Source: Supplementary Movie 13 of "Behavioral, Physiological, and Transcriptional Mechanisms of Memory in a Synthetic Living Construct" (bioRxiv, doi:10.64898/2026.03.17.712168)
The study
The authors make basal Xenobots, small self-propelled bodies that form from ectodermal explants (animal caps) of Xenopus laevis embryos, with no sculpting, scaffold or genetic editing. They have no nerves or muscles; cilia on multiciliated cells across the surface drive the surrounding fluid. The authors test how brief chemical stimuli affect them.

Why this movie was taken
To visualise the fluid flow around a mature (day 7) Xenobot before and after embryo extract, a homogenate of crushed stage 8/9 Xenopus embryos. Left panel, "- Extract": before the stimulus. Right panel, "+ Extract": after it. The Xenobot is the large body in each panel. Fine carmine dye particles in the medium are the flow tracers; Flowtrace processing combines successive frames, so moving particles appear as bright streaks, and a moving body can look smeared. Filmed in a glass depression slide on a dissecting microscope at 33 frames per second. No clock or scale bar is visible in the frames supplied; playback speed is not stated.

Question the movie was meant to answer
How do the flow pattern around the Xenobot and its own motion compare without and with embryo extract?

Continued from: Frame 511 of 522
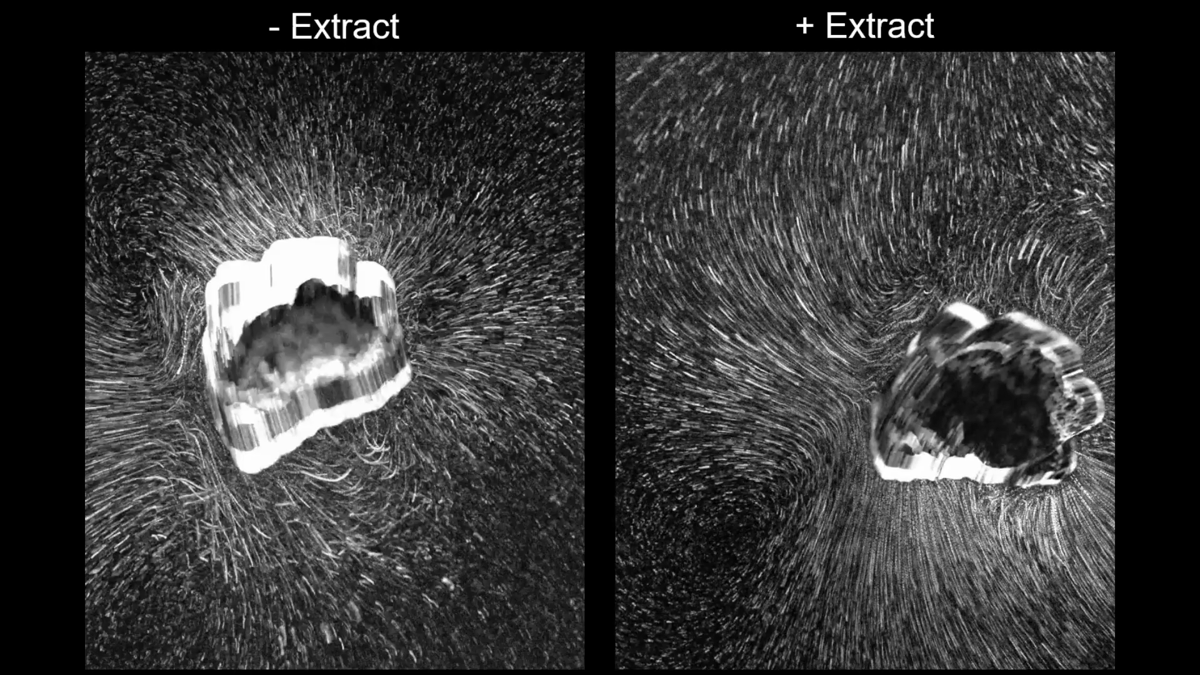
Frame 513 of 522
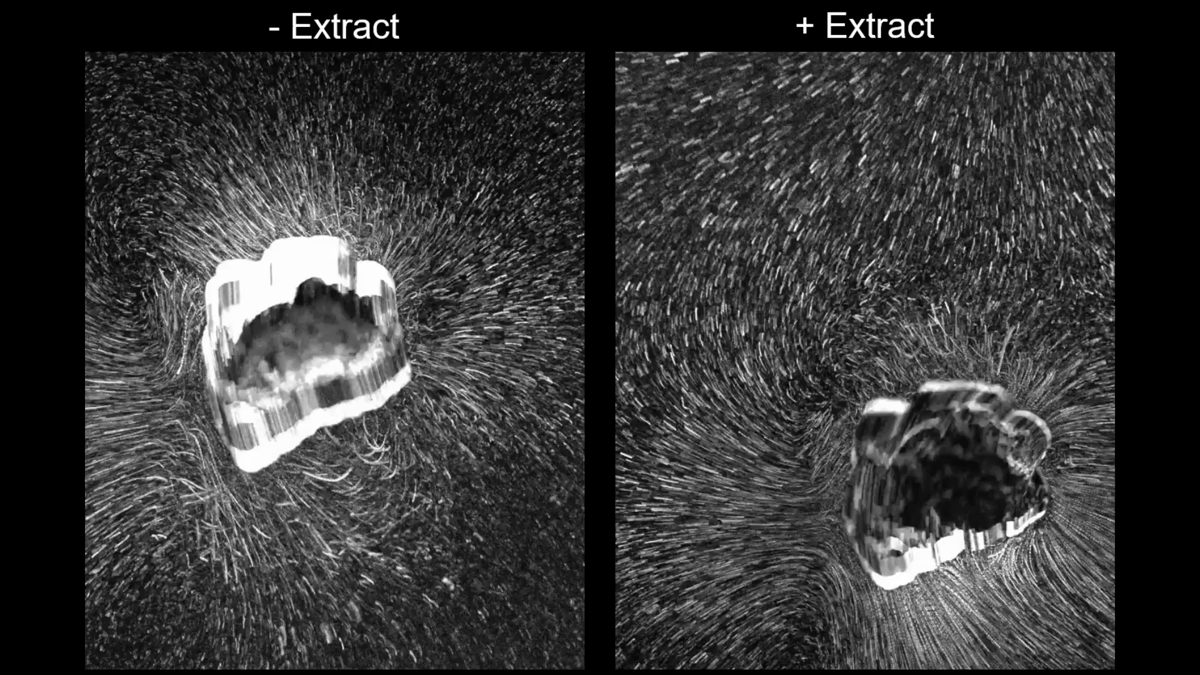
The Xenobot after extract has not swum backwards: its recording restarts in one frame step, with body and carmine tracks replaced together. The recording before extract is already replaying and barely changes.

Comparing the ends of the post-extract run, the stream-side corner of the flat edge advances a little over six tenths of a body width, the opposite corner only about a fifth, and the body turns by 25 to 27 degrees. That is about a third more than the turn before extract, over little more than half the travel. Unequal flank drive therefore looks like a property of this body's ciliary layout, while extract goes with slower, more oblique propulsion and a somewhat stronger turn.

The flank stream and rear fan are long and ordered from the start, whereas tracks ahead of the lobes begin as a loose fan and end curled beside them, perhaps because the body has turned within its own circulation. Small bright strands already lie behind the slower corner at the start; they thicken and extend rearward over the run.

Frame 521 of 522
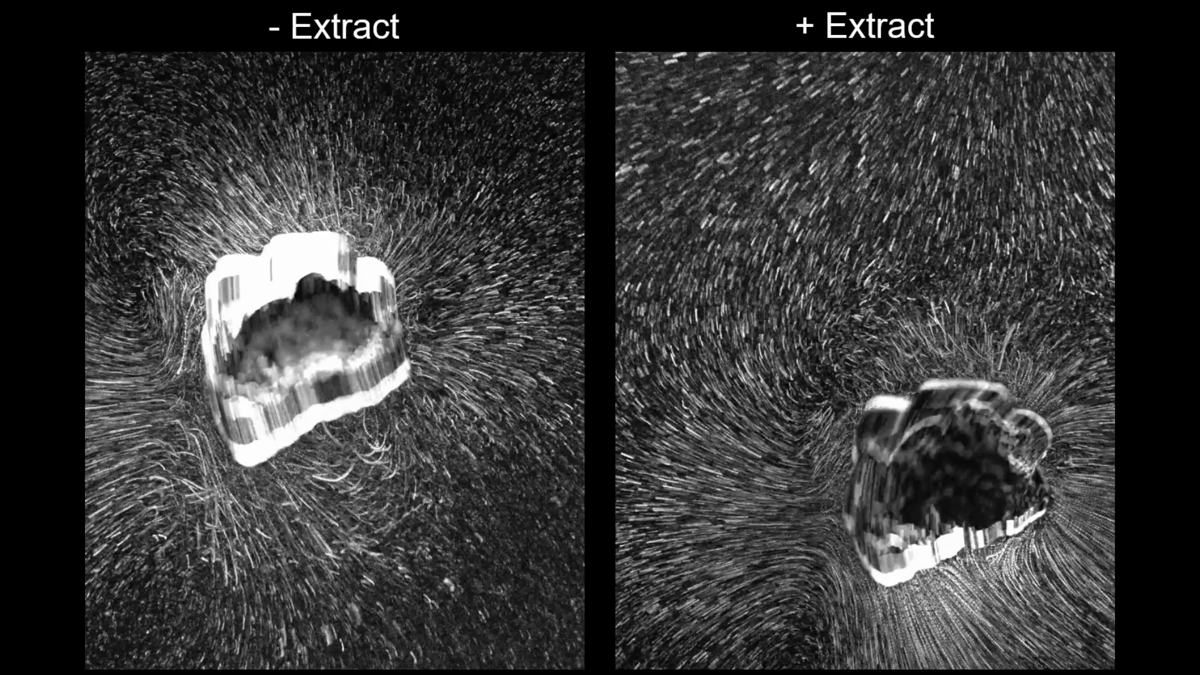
The Xenobot's cilia keep the same output over this short stretch, which only replays the opening run. Before extract the body creeps forward by about a fortieth of its width, lobes first; after extract it moves about half that, and the turn is under a degree in each. The bright hooks behind the slower corner before extract barely change as the flat edge moves away from them, so that carmine is probably in slow fluid or loose mucus rather than attached to the epithelium.

Taken together, the extract goes with a longer, more ordered flank stream and rear fan, and with slower swimming on a more oblique, tighter arc, while the same sense of turning is present in both conditions. A changed balance of thrusts over the surface would fit, with more drive acting sideways or out of the plane of view; drag on the glass could also slow the body. That comparison assumes both panels were combined and played at the same rate, and one body without visible ciliary beats cannot show which mechanism applies.

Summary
The Xenobot is a ball of mucociliary epidermis whose multiciliated cells pump fluid along its surface. With inertia negligible, its path shows how their thrusts sum over a lobed, asymmetric body. Carmine tracks show continuous pumping in both conditions, with no visible pause. Each recording runs about 255 frames and then replays (restarts at frames 256–257 and 511–512), so there is only one run per condition.

Both paths are steady arcs in the same sense. Before extract the body travels about 0.8 of its width and turns 20 degrees, its course about 15 degrees off the lobes-first axis. After extract it travels a little over half as far and turns 27 degrees, its course about 45 degrees off that axis, away from the stream flank. The arc radius falls from a little over two body widths to about one. These values hold throughout each run, so nothing develops in the propulsion within either recording. What does change is the flow: before extract, bright curls behind the slower corner fade by about frame 100 and rearward tracks fall into line; after extract, a slow eddy core opens beside the flank stream, and carmine behind the slower corner is drawn into hooks near frame 101, relaxes by 165 without clearing, and builds again by 233. Real durations are unknown.

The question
Partly. After extract, distant tracks are longer and more aligned, and the flank stream and rear fan reach farther, while the body moves at a little over half the speed on a tighter, more oblique arc (compare frames 1 and 165, or 291 and 451). Before extract, flow is more localised, with a dense fan off the lobes and swirls beside the flank. The layout is broadly shared, so extract seems to go with a redistribution of the same pumping regions. Streaks near the body do not give direction, but the study's velocity maps of what looks like the same body (Supplementary Movie 15) do: before extract, fluid leaves from both the lobes and the rear at similar speed; after it, outflow from the lobes nearest the stream is mostly lost and the rear jet nearly doubles, to over 9 × 10⁻⁵ m/s. The study also reports no overt change in the beating of individual cells, at its time resolution, and attributes the response to coordination between cells. This movie cannot itself show beating or causation: it has one body and no vehicle control or stated interval, and comparing tracks assumes equal frame-combining and playback.

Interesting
1. Flow reach and swimming speed separate: after extract, fluid is apparently moved farther while the body travels less. Opposing front and rear outflows are clearest before extract, so simple cancellation in the plane does not explain the slowing. The rest of the drive may act sideways or out of the plane, or the body may rub on the glass. In another ciliary swimmer, a snail larva, speed likewise did not follow beat frequency [PMC3867405]. The pattern is clear, the cause uncertain. Three-dimensional particle tracking in a deeper chamber would separate these.

2. The body turns the same way in both conditions, about a third faster after extract, suggesting a bias built into its shape and the layout of multiciliated cells. Day 7 Xenobots characteristically swim in circles [PMC12015265]. I am moderately sure. Repeated runs, followed by acetylated-tubulin staining to map cilia on each flank, would test whether thrust predicted from the map matches the turn.

3. Carmine gathers as hooked tracks behind the slower corner in both conditions. Converging streams may trap it, perhaps in strands of the gel-forming mucin that Xenopus skin secretes [PMC11514049]. I am unsure, since no mucus is visible. Lectin labelling of live mucus, or mucin knockdown, would show whether the hooks depend on it.

